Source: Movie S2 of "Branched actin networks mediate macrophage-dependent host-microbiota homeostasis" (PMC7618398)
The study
The authors delete Arpc5 in mouse blood-forming cells, follow intestinal and systemic health, and test what bone marrow-derived macrophages (BMDMs) lacking ARPC5 do when given bacteria. ARPC5 is one subunit of the Arp2/3 complex, which nucleates branched actin filaments.

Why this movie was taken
It is part of the live imaging of BMDMs meeting bacteria. Cyan is GFP-LifeAct, which labels F-actin; magenta is E. coli (how the bacteria are labelled is not stated for this movie). Two panels side by side, with no genotype labels: from the paper's order, left should be control Arpc5+/- and right Arpc5-/-. It appears to be a 3D rendering, seen from above in the first frame and from the side in the last. The printed clock runs from 00:00 to 03:50, probably min:s. Scale bars carry numbers without units and differ between panels and as the view changes, so sizes should not be compared directly.

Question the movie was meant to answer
How do the actin cytoskeleton and the handling of E. coli compare between macrophages with and without ARPC5?

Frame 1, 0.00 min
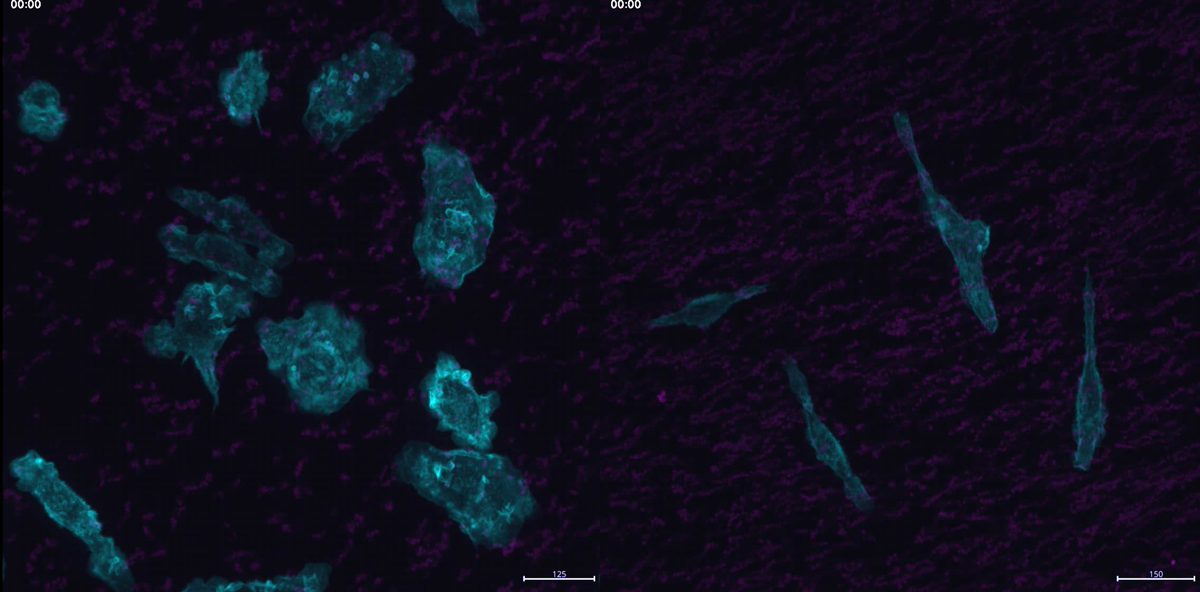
Macrophages patrol and eat by continually rebuilding the actin beneath their membrane. The Arp2/3 complex nucleates new filaments as branches on existing ones, and the resulting meshwork pushes out lamellipodia, ruffles and phagocytic cups. ARPC5 is one of its subunits; because the related isoform ARPC5L exists, losing ARPC5 may change or weaken the complex rather than abolish it. The experiment asks what that loss does to cell architecture and to the capture of E. coli.

The two populations already differ at the start. The presumed control cells are mostly broad, with scalloped, sheet-like margins, and LifeAct reports F-actin concentrated in edge folds, dorsal ridges and small rings, as expected of active branched assembly. The rings could be macropinosomes or phagocytic cups, but one frame cannot tell. The presumed ARPC5-null cells are thin spindles with tapered ends and almost no broad lamella, though one has a small actin-rich bulge on its flank. They still contain F-actin, so polymerisation itself persists, probably through other nucleators such as formins. Similar spindle shapes are known in macrophages lacking the Arp2/3 subunit ARPC2.

E. coli surround both populations, and some bacterial signal overlaps the control cells, but from above, bacteria inside, on top of or beneath a cell look alike, so uptake is not yet shown.

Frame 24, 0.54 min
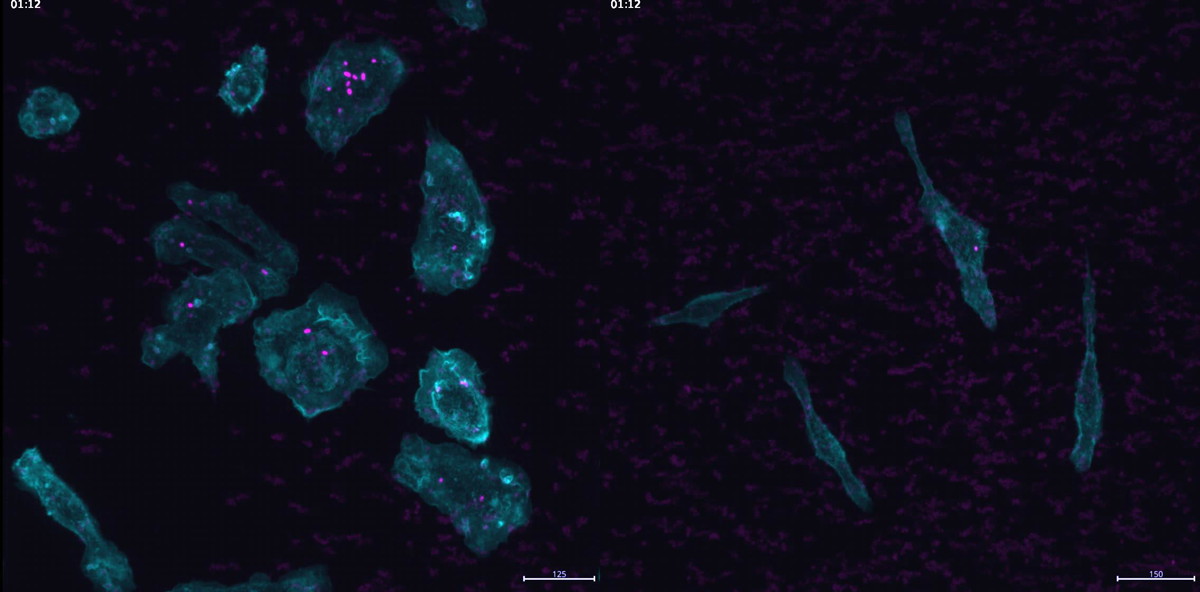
The presumed control macrophages now appear to be taking up E. coli. Bacterial signal builds up steadily at discrete spots over the cell bodies, reaching a cluster of roughly nine in one cell, while bacteria outside stay dim. This in-place brightening is probably the label responding to an acidifying phagosome, as with pH-sensitive dyes; crowding of several bacteria could also contribute. The speed is not out of line: in the study's genotype-labelled companion movie, one bacterium seized by a control macrophage turns very bright about two clock-minutes after contact, once its actin cup has dispersed, and here bacteria were already present at 00:00. The brightest spots lack a clear F-actin ring, consistent with phagosomes that have already shed their actin coats, though the top view still cannot prove internalisation.

LifeAct shows control ruffles and rings forming and dissolving, and the large round cell extends a broader lamella with curled folds, as rapid branched assembly would produce.

The presumed ARPC5-null spindles barely change outline. Only the cell with the flank bulge gains a single bright spot, near that bulge, so uptake may be reduced rather than abolished; their smaller surface also means fewer encounters.

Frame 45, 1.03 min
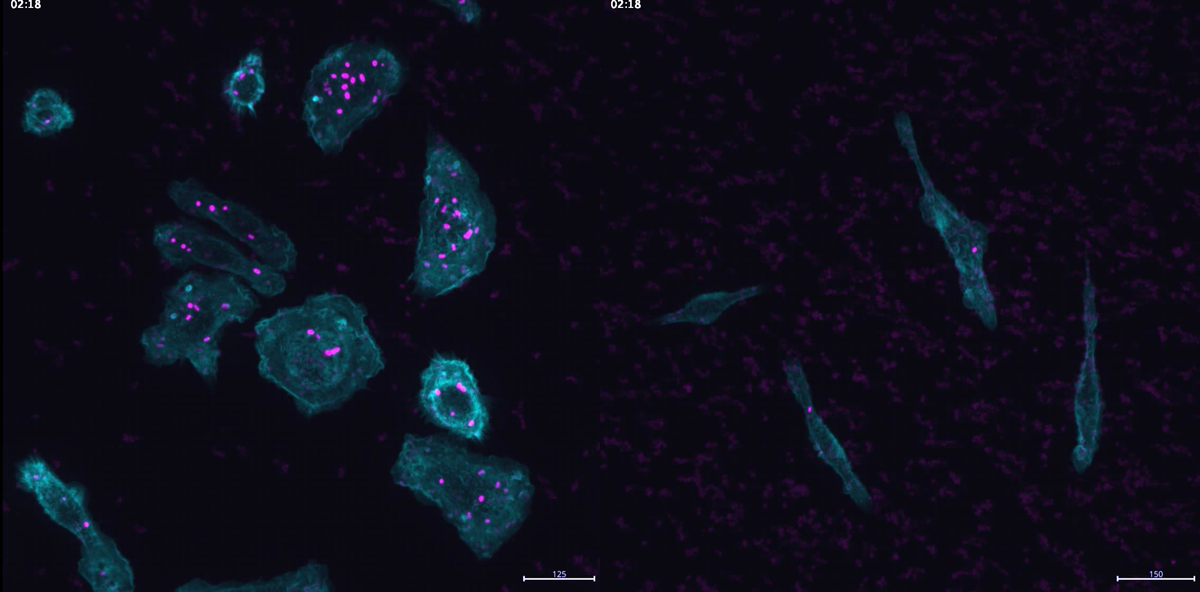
The presumed control macrophages keep accumulating bright bacteria, now in nearly every cell in view, including ones that were empty at 01:12. The tall cell shows a suggestive order: its F-actin folds and rings break up from about 01:21, while its E. coli signals rise from one at 01:12 to about ten at 01:40 and at least twelve at 02:18. That fits cups closing and then shedding actin, though closure itself is not resolved. The round cell also loses its curled folds, but its spread area falls by only about 12%, so ruffling subsides while most of the lamella remains.

Each spot brightens in place, typically over about 40 s. This suits acidification. Immobilisation could also sharpen captured bacteria, but it is a weak explanation alone: in the labelled companion movie a bacterium stuck to an ARPC5-null cell stays put for over two clock-minutes without brightening.

The presumed ARPC5-null spindles hold their shape. The flank-bulge cell keeps its single spot, and one other gains a spot at its narrow neck that builds slowly from about 01:12 to 02:09 with no F-actin focus there, despite plentiful bacteria nearby. Scarce prey therefore cannot explain their low capture; poor protrusion or engulfment probably does.

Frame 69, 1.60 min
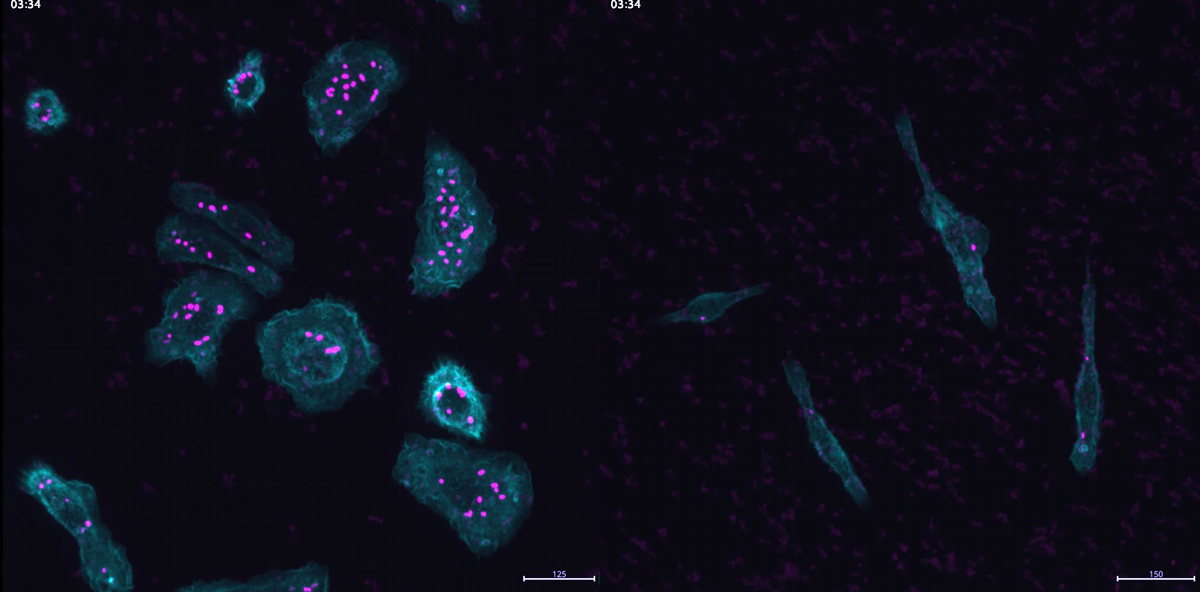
The presumed control macrophages are still taking up E. coli, though gains are now uneven. The broad lower cell and the previously sparse small and elongated cells add bright bacteria, whereas the round cell stays near four despite continued edge ruffling, so ruffling alone does not predict capture. Existing spots persist nearly in place, as expected of bacteria held in phagosomes. In the tall cell, a compact F-actin focus flares beside a bacterial cluster from 03:05 to 03:18 and is nearly gone by 03:34, when a faint E. coli signal is visible in its place. That order favours a late cup closing on a new bacterium over actin reassembling on an old phagosome, although an unrelated ruffle remnant is possible.

The presumed ARPC5-null spindles now make some contacts. The long right-hand cell gains a spot on its thin process and another near its blunt end; the second brightens as a small F-actin focus at the same place fades, and an actin ring forms close by, so these cells can still build local, cup-like actin. The smallest cell gains a faint spot. The neck spot, however, drops abruptly between 02:37 and 02:46, then faintly returns at the same place by 03:34. Release and a second contact, or a sudden change in the bacterium's surroundings, could explain this. Engulfment thus appears inefficient, not absent.

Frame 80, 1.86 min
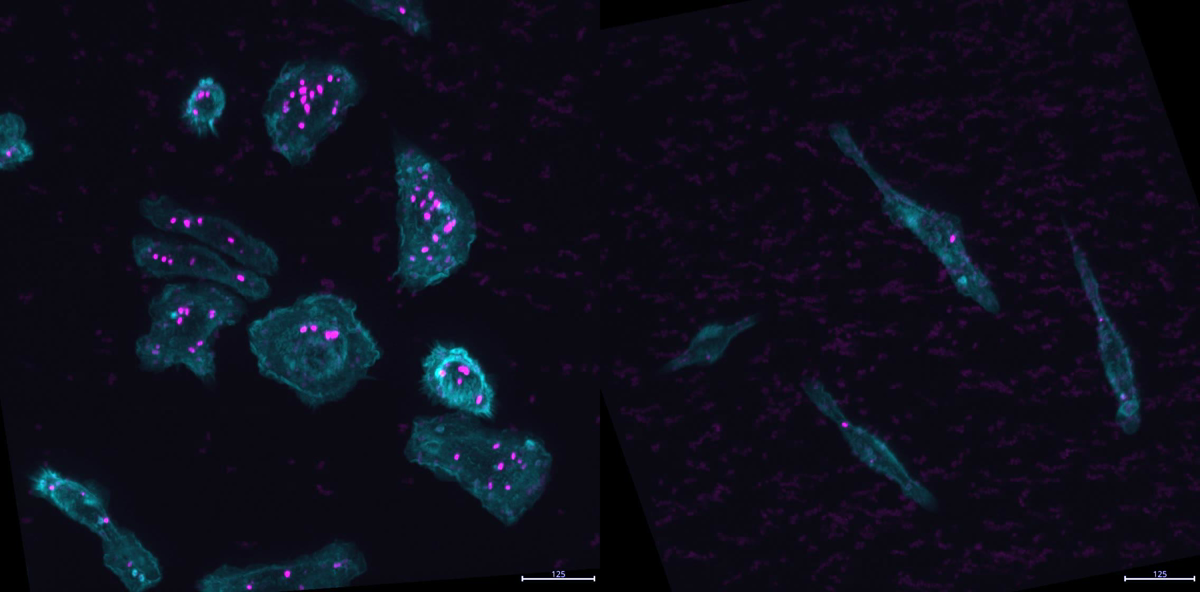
Up to 03:56 the presumed control macrophages mainly retain captured E. coli, adding only a few. Their clusters keep nearly the same number and arrangement, as expected if the bacteria are held in phagosomes. In the tall cell, a distinct E. coli signal now marks the place where the compact F-actin focus had flared, strengthening the idea that the flare was a late cup around a new bacterium. A fresh, smaller F-actin focus appears beside the cluster at 03:49, so engulfment or other local actin assembly is still going on.

The presumed ARPC5-null spindles still hold few bacteria: two in the long cell, one in each of the others, with the neck spot slowly regaining signal at its old place.

After 03:56 the clock disappears, the view starts to tilt and the sequence runs backward, reaching roughly 02:37 here. The brighter neck spot and the empty smallest cell are therefore the earlier state of these cells, not a new contact or a release, and the F-actin flare that seems to reappear in the tall cell is the earlier one seen again.

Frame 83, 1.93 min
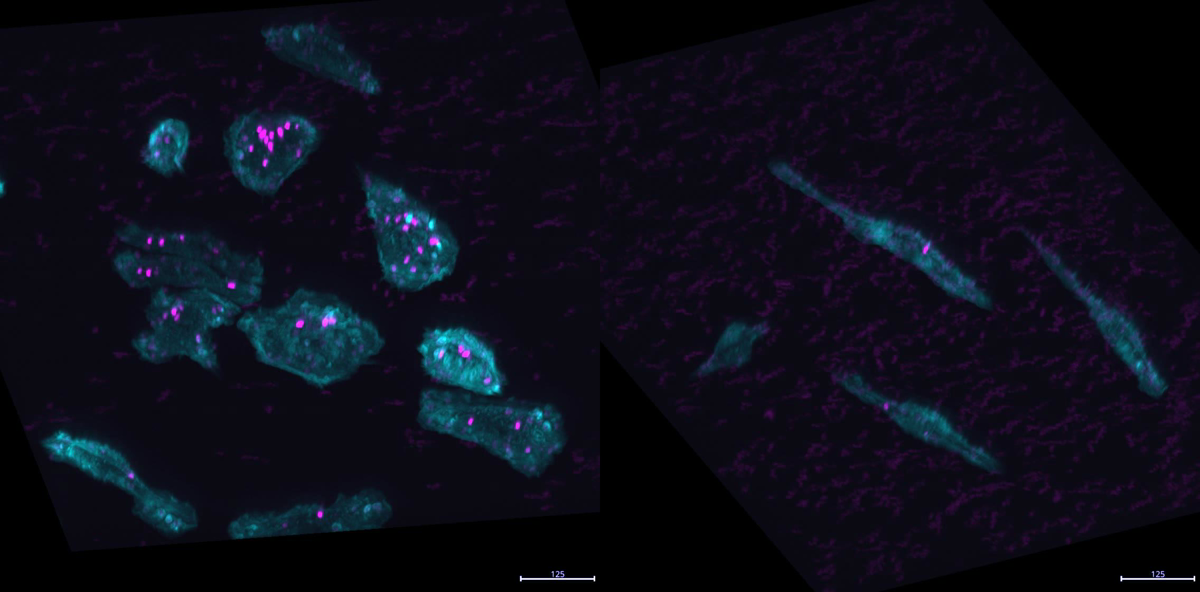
No new capture can be read here, because the sequence is running backward as it tilts and now shows the macrophages roughly as they were at 01:50; the tilt does add evidence about depth. In the presumed control upper rounded cell and the tall cell, the E. coli clusters stay within the cell outlines as the angle changes, so these bacteria sit in or directly on the cells rather than drifting above them. The rounded cell's cluster shifts toward its far edge, as expected if it lies high in the cell, but enclosure by membrane is still unproven.

F-actin foci stand out beside bacteria in the tall cell and over the round cell's cluster. They belong to the period when the tall cell's folds were breaking up and its bacteria were brightening, so cups closing or shedding actin are a likely source; upright dorsal ruffles brightened by the oblique view could look alike.

Among the presumed ARPC5-null spindles, the flank-bulge cell keeps its spot and the neck cell has its early one, while the long right-hand cell and the smallest cell carry none, because they had not yet captured any. Their empty appearance is not release or digestion.

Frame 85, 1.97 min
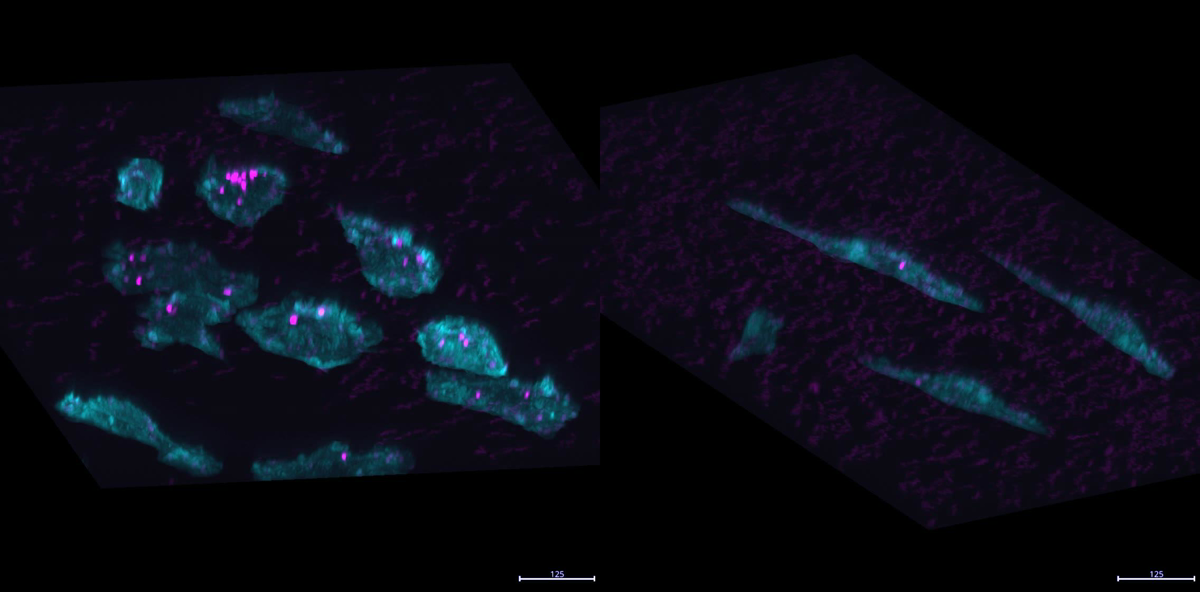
The tilt turns the comparison from outline to height, while the backward-running sequence shows the macrophages near 01:30, when control ruffling was still vigorous. Folds or ridges of F-actin project along the far edges of the presumed control tall cell, round cell and broad lower-right cell, as expected of dorsal ruffles built by branched assembly. The round cell's ridge fits the curled folds it carried at that time seen from above. Ruffles are therefore a likely source of at least some of the F-actin foci beside bacteria, alongside cups.

The dense bacterial cluster in the upper rounded cell moves further toward its far edge, supporting a position high in the cell. In the round cell, one bacterium now overlaps the F-actin ridge, which could mean a cup, an overlying ruffle or simple alignment along the line of sight. The controls carry fewer bright E. coli because this is an earlier stage of uptake, not because bacteria were digested or lost.

The presumed ARPC5-null long cells look smooth and low, consistent with weak dorsal protrusion, and only the flank-bulge cell has a clearly bright spot, as it did at this stage from above.

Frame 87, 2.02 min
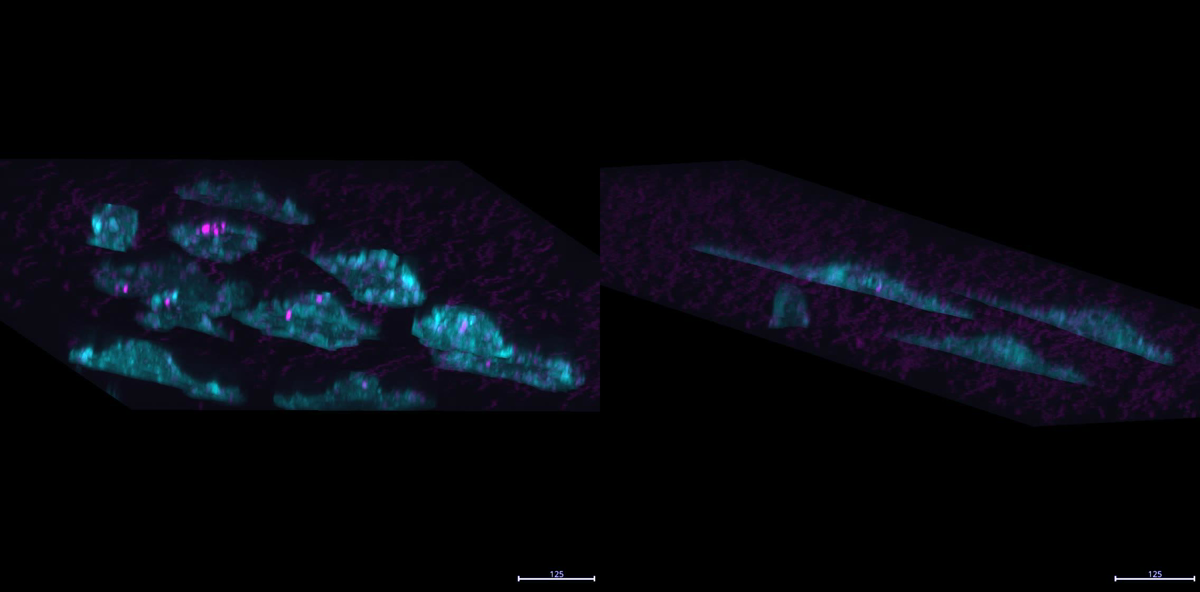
The presumed control macrophages now show their height, at a stage near 00:50 because the sequence is still running backward. They are F-actin-rich domes with uneven tops, with upright folds or blebs along the tall cell and the large round cell. This strengthens the case for dorsal protrusions before most bacteria had been captured, although vertical streaking along the optical axis probably exaggerates them. In the lower-left cell, upright F-actin foci stand out on either side of a bacterium, as a cup might look, but two neighbouring ruffles would look the same.

In the upper rounded cell, the first bright E. coli lie grouped near the upper part of the profile, which argues against bacteria trapped beneath it. In the round cell, one bacterium lies within the profile and another near its crest; neither position proves enclosure.

The presumed ARPC5-null spindles are not uniformly low: each elongated cell rises to a central hump, probably over the nucleus, and tapers into thin processes. Their tops nevertheless remain smoother, consistent with weak dorsal ruffling. Only the flank-bulge cell has begun to show its bacterium. The small number of spots in both populations reflects this early stage, so nothing here indicates release or digestion.

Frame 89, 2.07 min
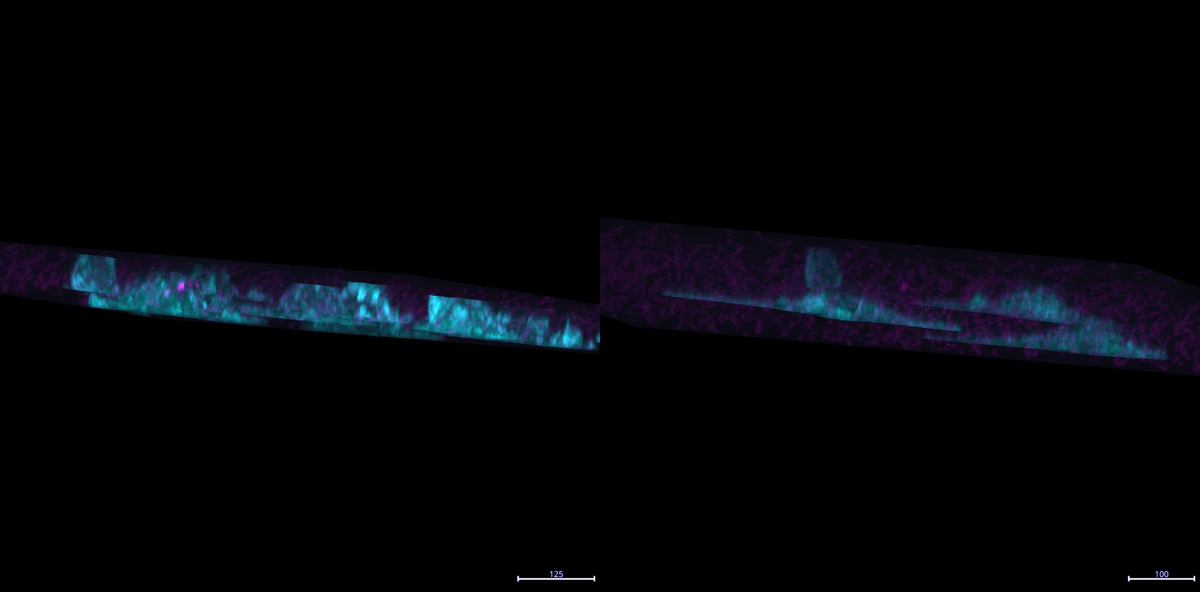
The nearly edge-on view shows how the macrophages occupy depth before much uptake, since the backward-running sequence has reached roughly 00:25. The presumed control cells rise as thick, uneven F-actin-rich bodies from a flat base, where they probably adhere to the substrate. Several, including the round cell, end in straight tops, probably cut off by the limit of the imaged volume, so their full height is unknown.

One bright E. coli lies well above the base, consistent with early capture high in the upper rounded cell. Neighbouring cells now overlap in profile, so this cannot show enclosure, and F-actin beside a bacterium may belong to another cell.

The presumed ARPC5-null spindles keep a smooth central hump and very thin processes along the base, supporting weak dorsal ruffling rather than a simply flattened body. A bacterial spot stands clear of their LifeAct outlines. It is brighter than typical free bacteria but much dimmer than the captured one in the control cells, so it does not show that free bacteria reach the brightness of captured ones.

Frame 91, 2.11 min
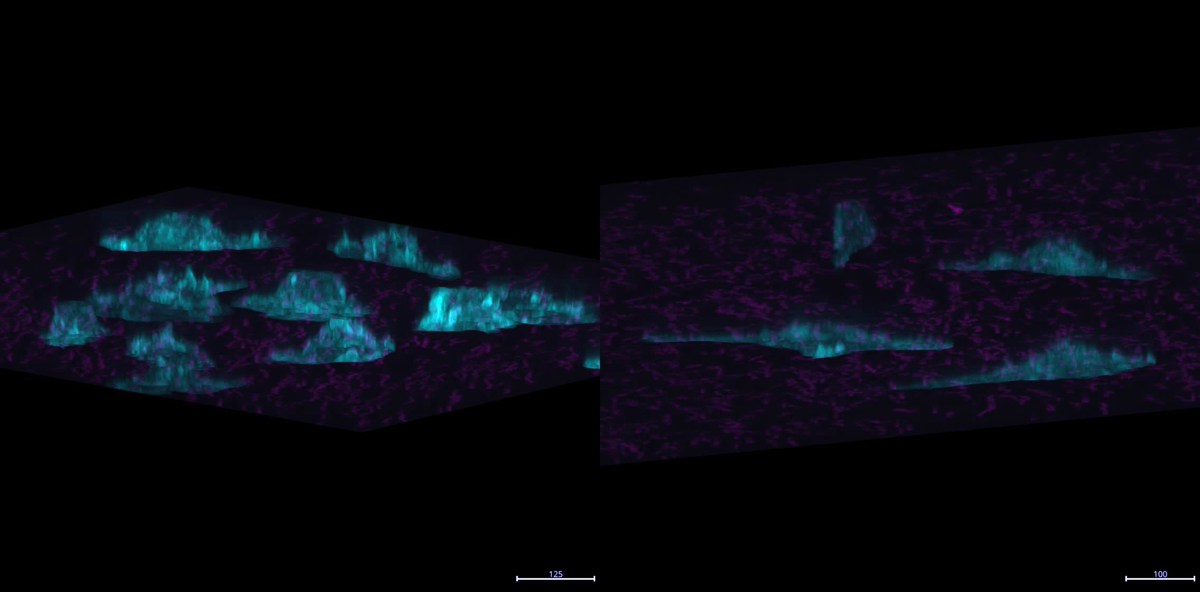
The changing view separates cells that overlapped and the sequence has run back to its start, so each macrophage's architecture can be judged alone before bright bacteria accumulate. The presumed control cells are thick F-actin-rich bodies on flat, thin-skirted bases. Several carry separate peaks, which supports dorsal ruffles or folds belonging to individual cells, not neighbours stacked in line. One cell at the back is a complete dome, whereas at least one other still has a flat top, so the probable truncation does not affect every cell.

The three elongated presumed ARPC5-null cells show a low central hump with long, thin processes along the base. Their margins are finely uneven but lack tall peaks, consistent with weak dorsal protrusion. The flank-bulge cell has a local F-actin concentration near its bulge, so some regional assembly persists.

The bright E. coli clusters are absent from the control cells because uptake has not yet occurred at this stage, not because bacteria were lost. The spot lying clear of the null cells is somewhat brighter than other free bacteria.

